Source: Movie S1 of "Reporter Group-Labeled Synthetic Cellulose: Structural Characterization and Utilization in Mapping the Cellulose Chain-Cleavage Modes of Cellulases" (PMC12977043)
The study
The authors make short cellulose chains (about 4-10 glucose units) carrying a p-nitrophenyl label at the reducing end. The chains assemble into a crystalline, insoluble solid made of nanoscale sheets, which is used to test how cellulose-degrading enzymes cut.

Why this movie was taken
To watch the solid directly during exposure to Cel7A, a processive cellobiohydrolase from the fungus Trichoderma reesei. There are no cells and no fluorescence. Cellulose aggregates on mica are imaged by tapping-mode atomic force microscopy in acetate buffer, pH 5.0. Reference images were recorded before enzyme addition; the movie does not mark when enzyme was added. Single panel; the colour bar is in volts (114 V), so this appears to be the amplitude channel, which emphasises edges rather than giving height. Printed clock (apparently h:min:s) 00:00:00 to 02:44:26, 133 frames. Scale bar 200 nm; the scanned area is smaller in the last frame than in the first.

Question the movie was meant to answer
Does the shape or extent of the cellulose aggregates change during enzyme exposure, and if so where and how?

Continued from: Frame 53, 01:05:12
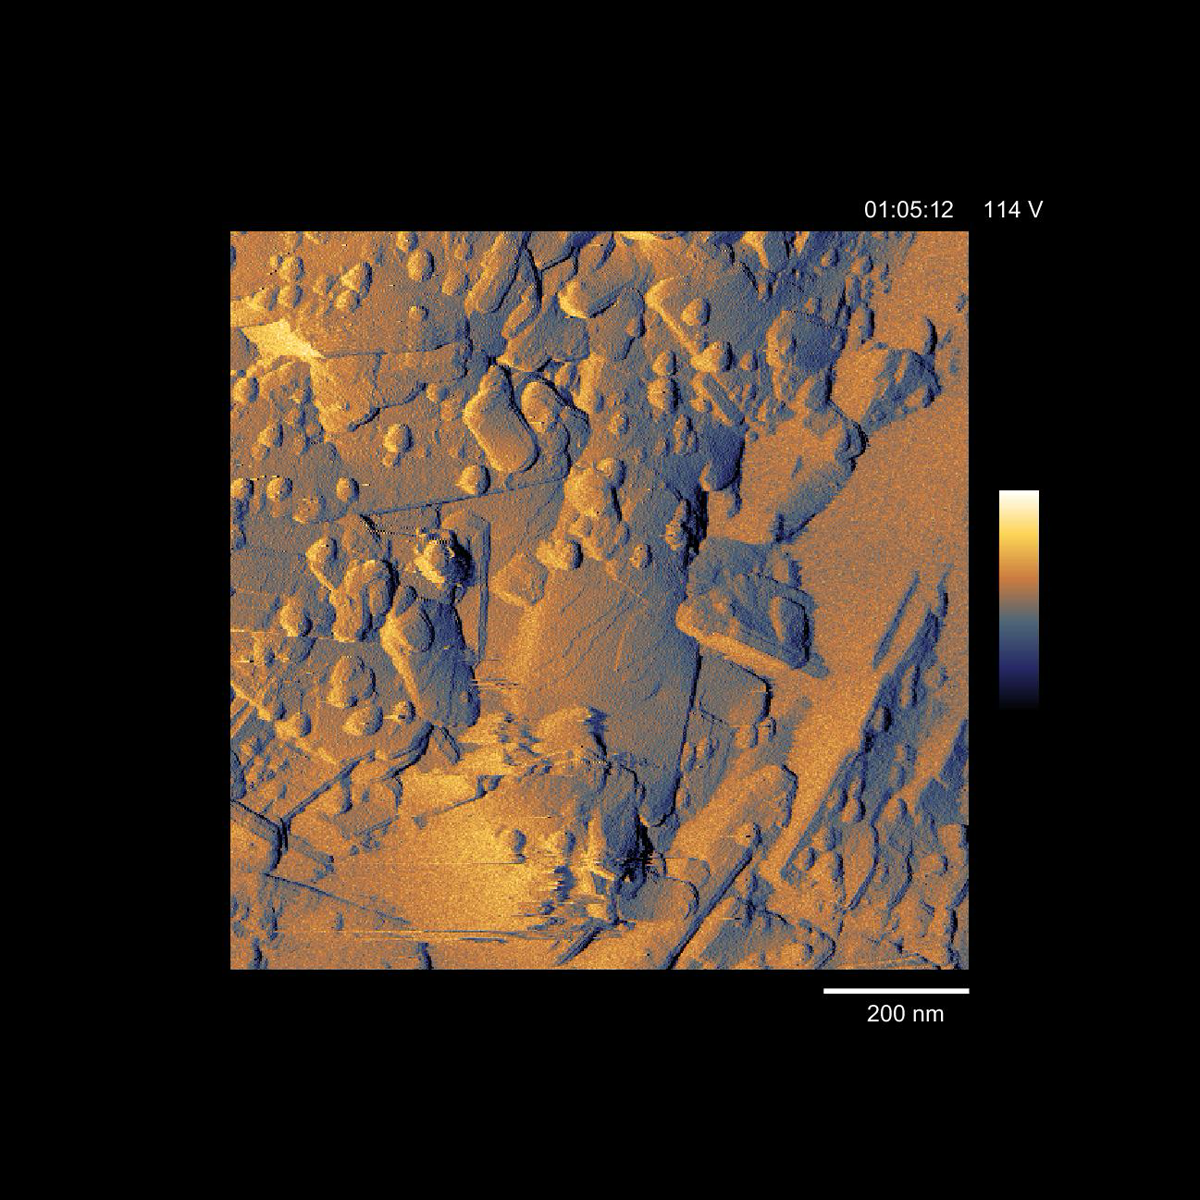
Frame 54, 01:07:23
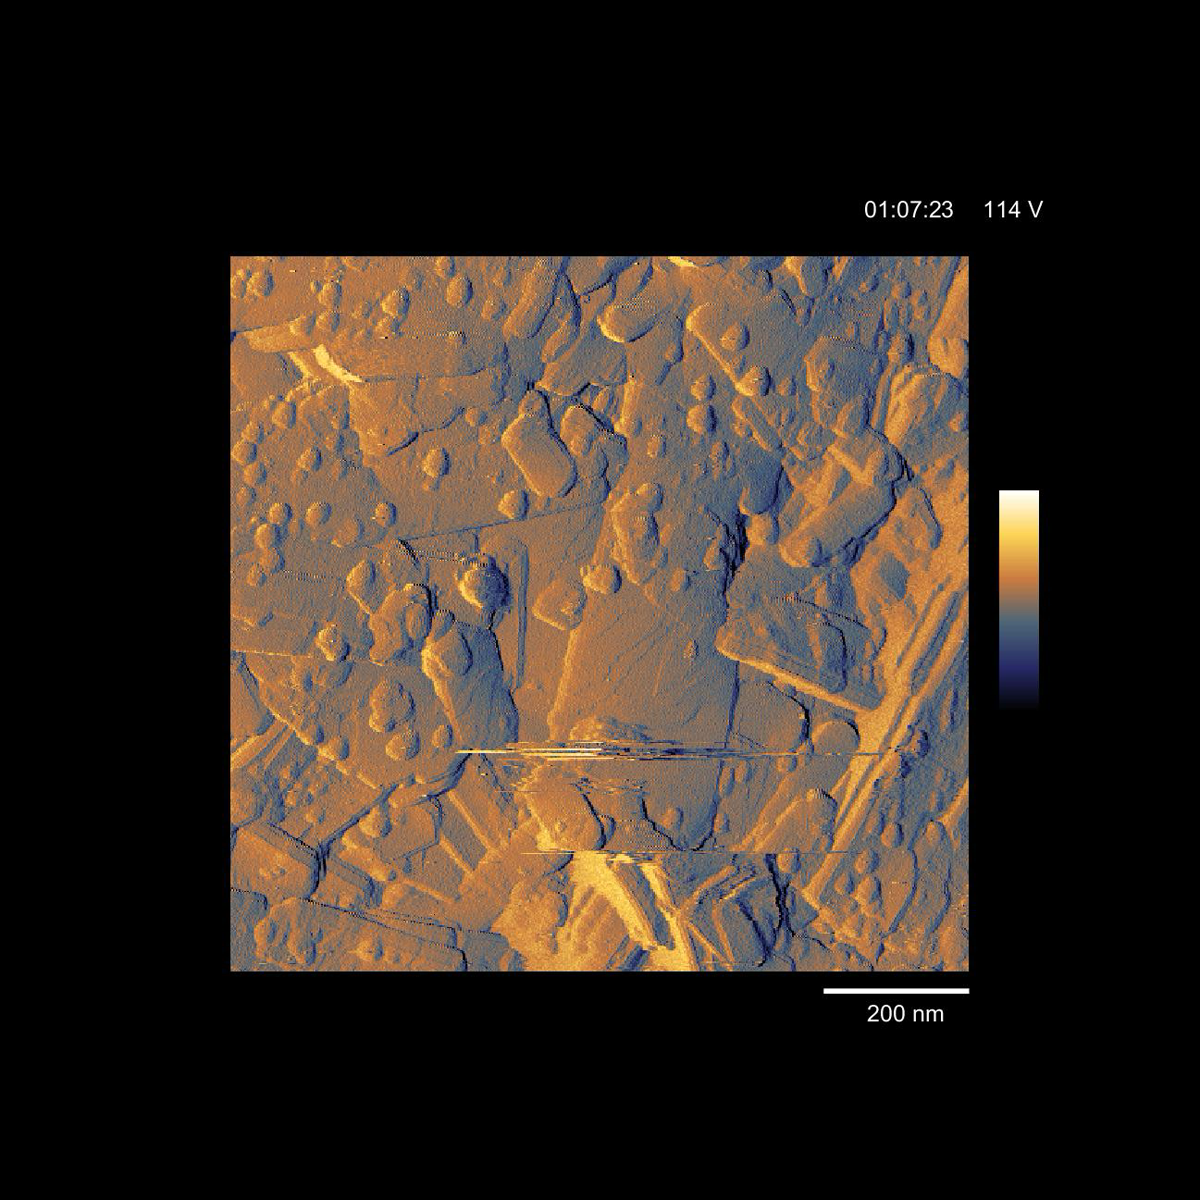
The loose cellulose at the foot of the bared sheet has been moved again, and the sheet beneath it has survived. The broad plate left there at 1:05:12 is gone, and the sheet's lower end now lies largely uncovered, with its border clear down to a blunt tip. Streaks across the face suggest that the tip was dragging material through. Below an abrupt scan line at the sheet's end, steep ridged pieces appear, probably stacked sheets tilted on edge that shifted into place mid-scan, so that line is no cut face.

Small bodies about 15–25 nm wide now sit on the sheet's face and are probably stranded fragments; they are larger than expected for single Cel7A molecules. The thick block keeps its tilt. On the outer slope, platelets, a rounded body and paired ribbon edges emerge where relief had been featureless, most likely through better tip tracking rather than growth or digestion.

The sheet's long side and fine lines persist after roughly 65 nm of drift, so rim erosion by Cel7A remains unshown.

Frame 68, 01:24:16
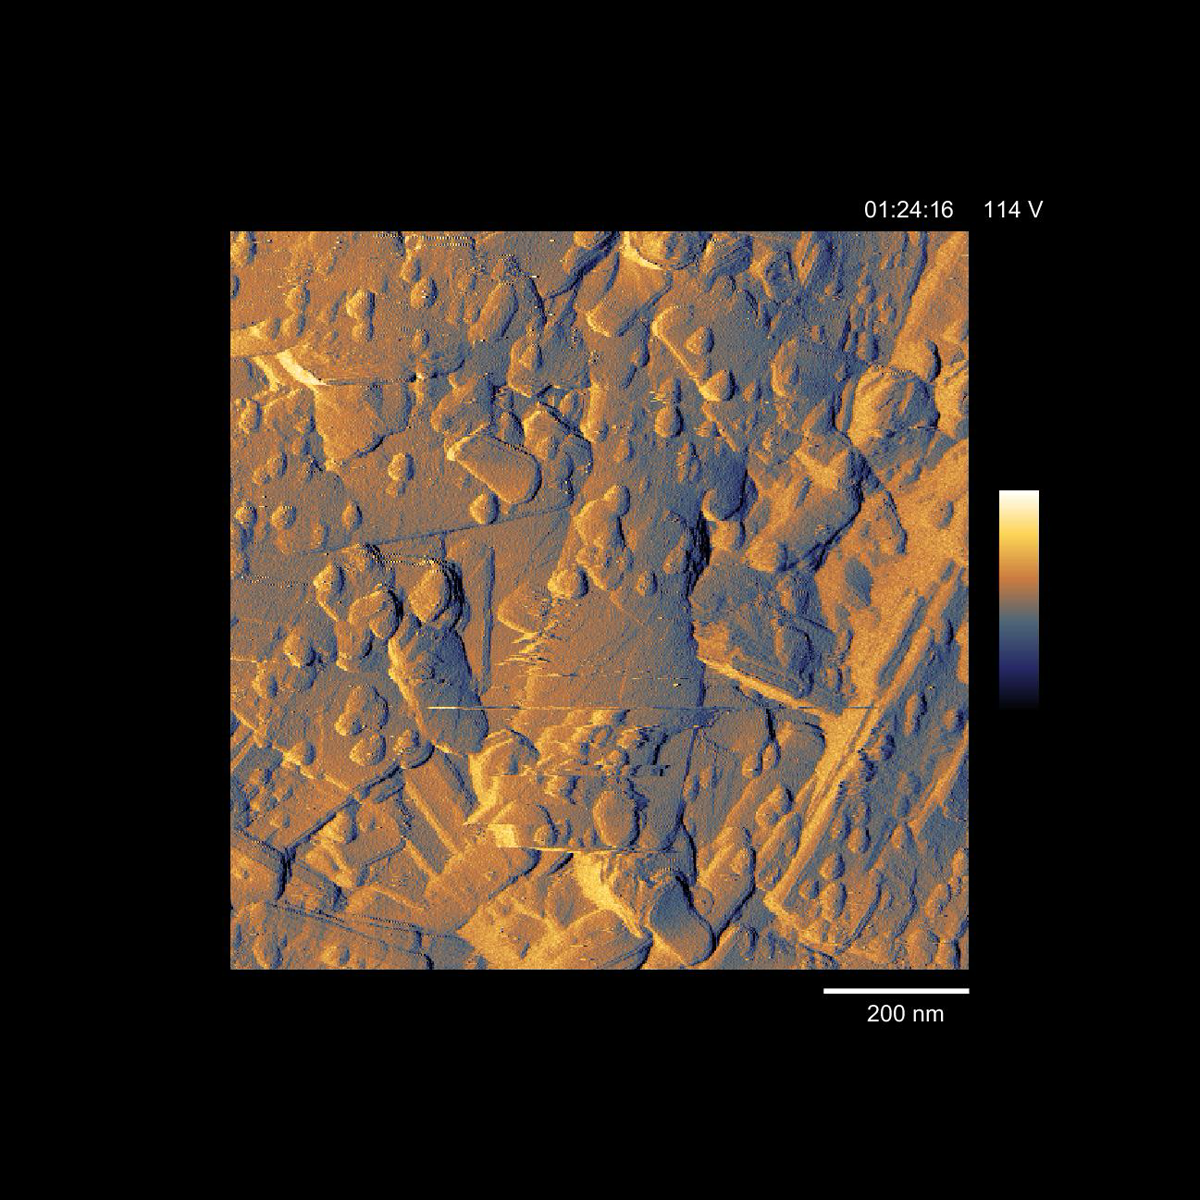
Away from the loose debris, small pieces of the solid now shrink from their ends for the first time, the change most like enzymatic removal so far. A rod-like platelet on the upper sheet, about 105–110 nm long through the first hour, loses its overhanging tip between 1:10:00 and 1:12:22, then shortens from about 70 to 55 nm by 1:24:16 while its other end stays put. A thin shelf beneath the long sheet border on the inner side loses its far end between 1:11 and 1:14:45, and its new rim then recedes roughly another 20 nm. The first losses are abrupt enough to be breaks, but the slower shortening is what cutting by Cel7A would predict. Tip wear could also do it, and enzyme presence remains unmarked.

Loose cellulose meanwhile travels over the bared sheet. Streaked blocks crowd the foot from 1:10:00 to 1:13:34, ragged material lies along the inner side by 1:18:19, and a block and lobed plate ride high on the face at 1:21:53 before giving way to smaller lumps, probably pushed and broken by the tip.

The bared sheet's outer long side stays straight whenever uncovered, so rim loss is selective. The pivoted block keeps its tilt, and field-wide softening probably reflects a blunter or fouled tip.

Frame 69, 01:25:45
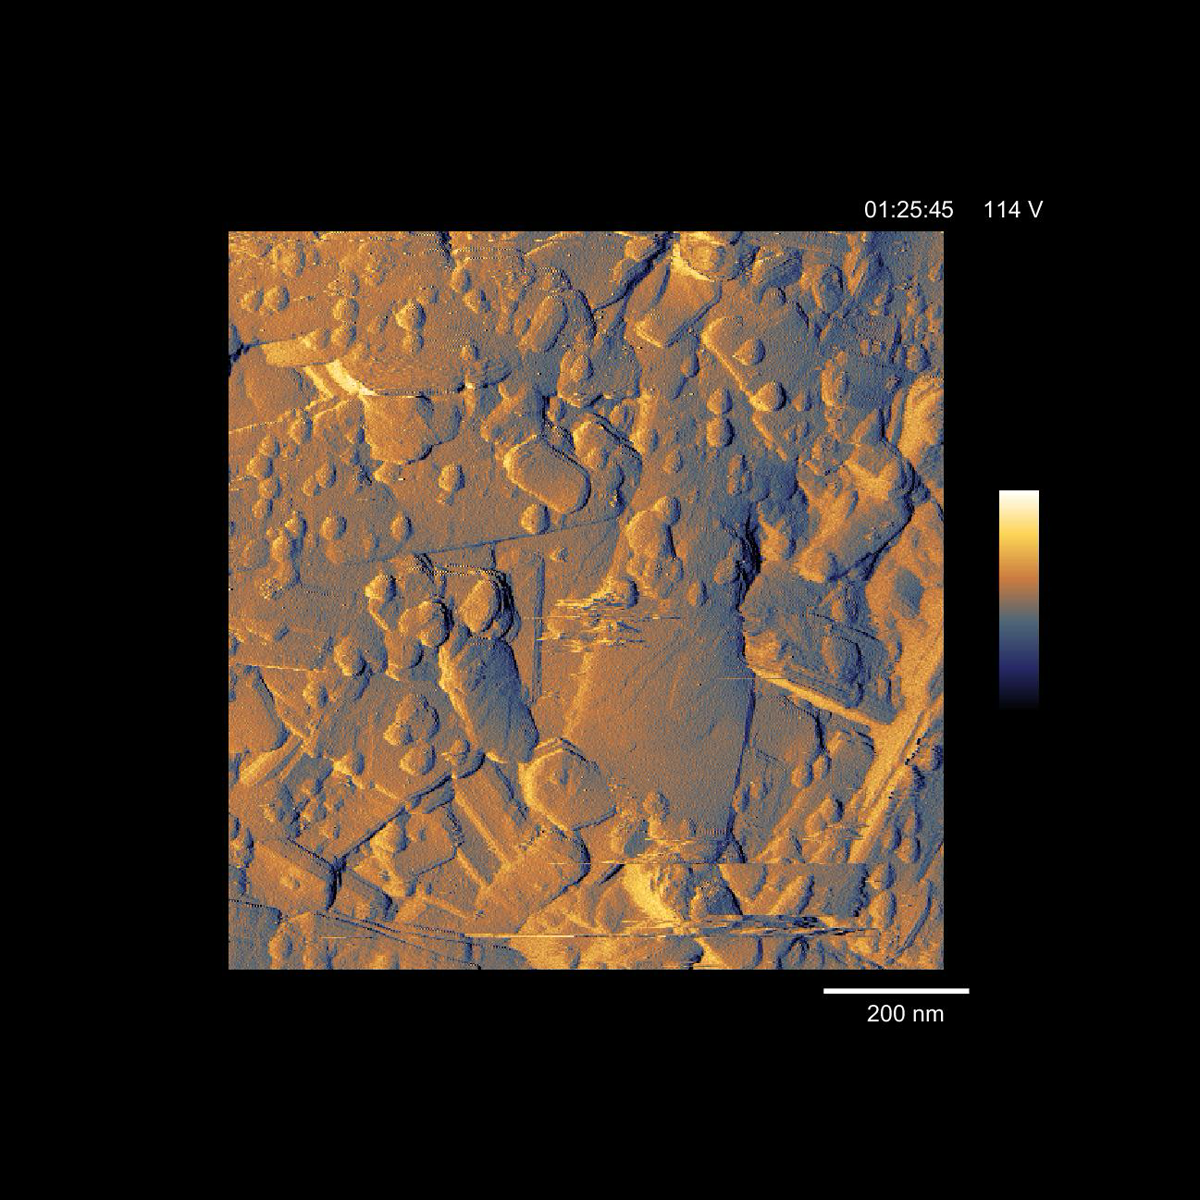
The loose cellulose has been cleared off the bared sheet, and the sheet beneath again looks whole. The lumps and streaked plate remains on its lower face at 1:24:16 are gone, leaving a smooth face with fine oblique lines and only a few small bodies near the foot. A faceted block roughly 110 nm wide stands complete beside the inner lower corner, where only a cut-off piece showed before. It may have been uncovered, or it may have gathered displaced material. The inner side, too streaked to judge earlier, now runs clean along its middle stretch with no obvious notch, while streaks higher up and at the foot show continued dragging by the tip.

The thin shelf beneath the long sheet border has lost more: its lower tongue is gone, leaving a rounded end beside a small body. Beyond the bared sheet's outer side, a rounded body in a recess has given way to ragged relief, and a small body now sits where streaks had been on the higher sheet, suggesting loose pieces leaving or lodging. After about 70 nm of shared drift, the bared sheet's outer long side remains straight, so retreat is still confined to small, thin pieces. Slow cutting by Cel7A could explain the shelf, but so could tip wear.

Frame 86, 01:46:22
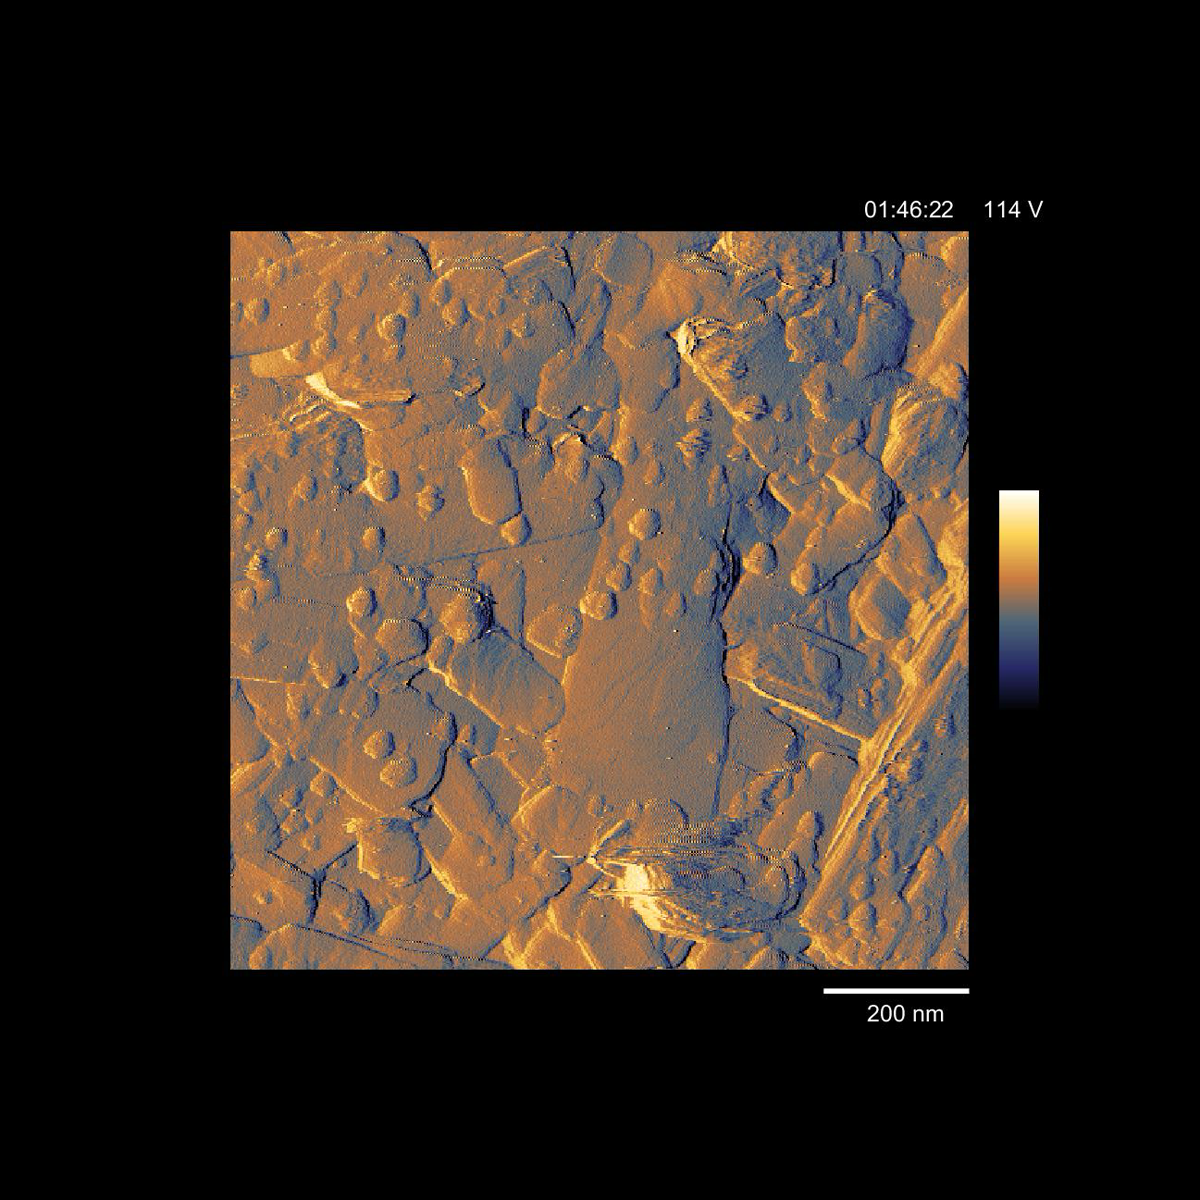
The small, thin pieces of cellulose are now being consumed, or worn away, down to nothing, while thicker sheets persist. The rod-like platelet shrinks from about 50 nm to a stub and is gone by 1:33:17. The thin shelf beneath the long border shifts, rounds up and is no longer recognisable by 1:34:28, when a faint, lobed sheet about 110 nm across lies in its place. That sheet keeps its outline until about 1:41:36, then retreats from one side to a strip roughly 45 nm wide by 1:46:22, while the bodies and crest beside it hold position. Stepwise one-sided loss with no fragment left nearby is what Cel7A cutting from a rim would produce; tip abrasion remains possible, and tip imaging changes near 1:33, when ridges elsewhere sharpen.

On the higher sheet beyond the bared one, a smooth rounded end opens into ragged terraces between 1:35:39 and 1:39:14 and keeps them, while a rounded body on its face loses its outline. Enzyme could peel layers there, and so could the tip.

Loose pieces keep moving: the thick block turns after 1:33:17, the oval platelet stands upright by 1:46:22, and ridged material gathers at the foot. The bared sheet's exposed outer side still shows no clear retreat.

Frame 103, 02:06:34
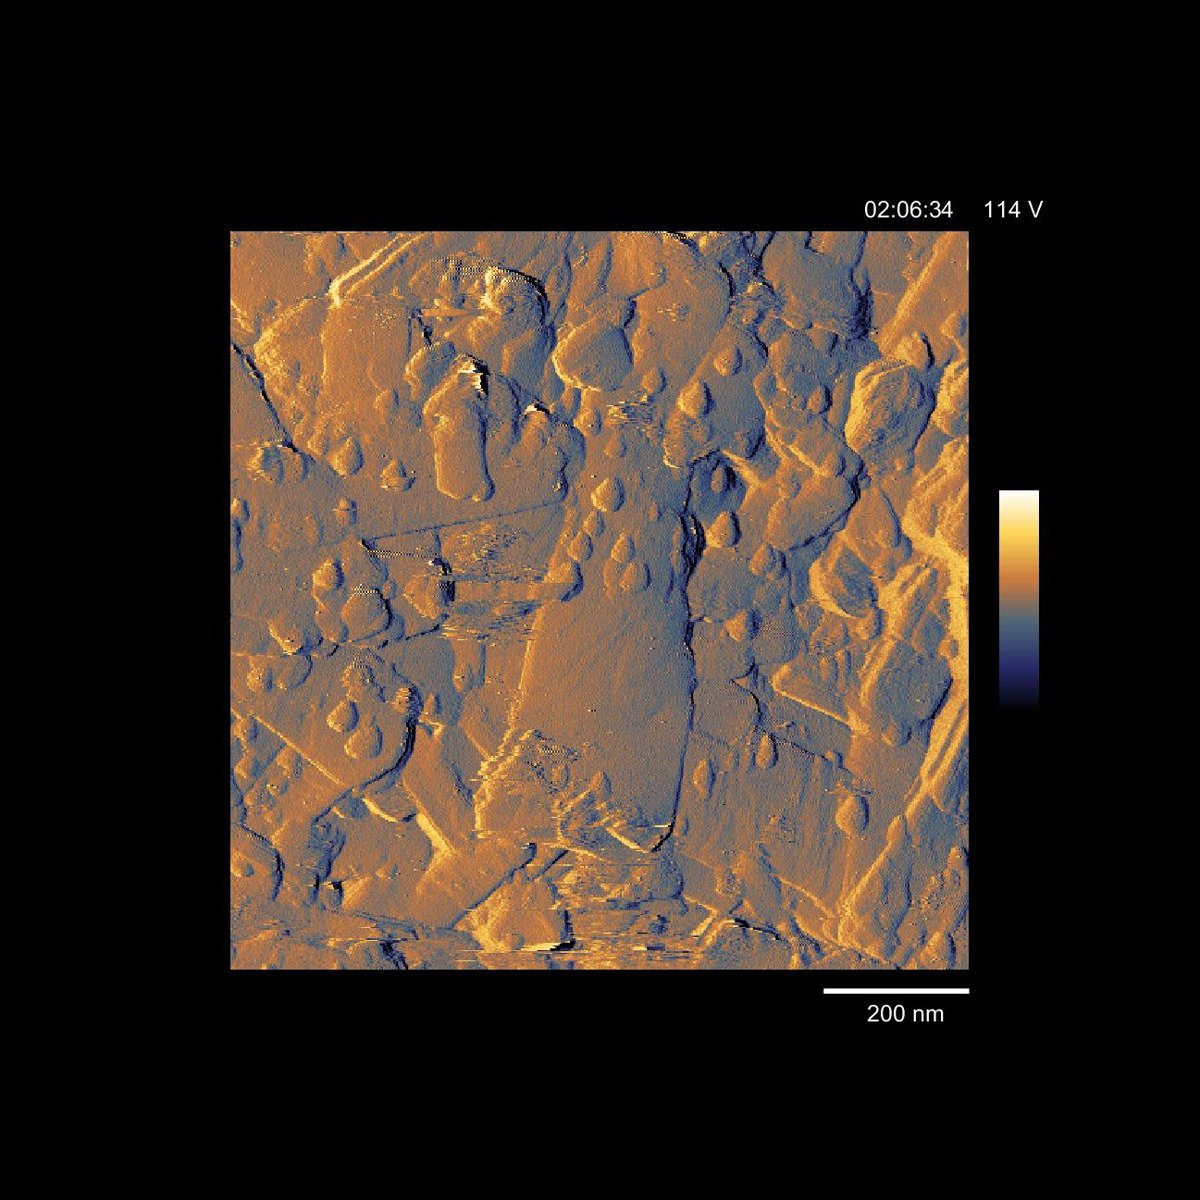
The solid now shows two kinds of loss side by side: slow retreat of thin pieces and sudden departure of large ones. The clearest retreat yet is on a narrow, parallel-edged sheet among the ribbons on the inner side. A notch opens in its exposed long edge at 1:52:18 and deepens scan by scan across a width of about 45 nm; by 1:57:04 the sheet is divided, and by 1:58:15 the smaller part is gone, leaving a rounded remnant that then holds. Such local, progressive loss beside unmoved neighbours fits Cel7A cutting better than any jump seen so far, though enzyme timing is unmarked and tip wear could deepen a flaw. A terraced stack near the long border also narrows from about 145 to 100 nm before it is cut off at 1:59:26, and a plate toward the outer slope loses about 30 nm from one end between 2:03:00 and 2:06:34.

Elsewhere the loss is abrupt. The ragged terraces on the higher sheet vanish by 1:51:07. The ridged outer ribbon bows into a thick curved body at 1:54:41, is cut off mid-scan at 1:59:26, and by 2:03:00 its lower stretch has left, probably pushed by the tip. Around the bowing, the plate beside the bared sheet loses nearly 100 nm of its near end.

The thick block has left by 1:49:56, and the fan at the foot clears by 2:06:34. The bared sheet's outer side stays continuous.

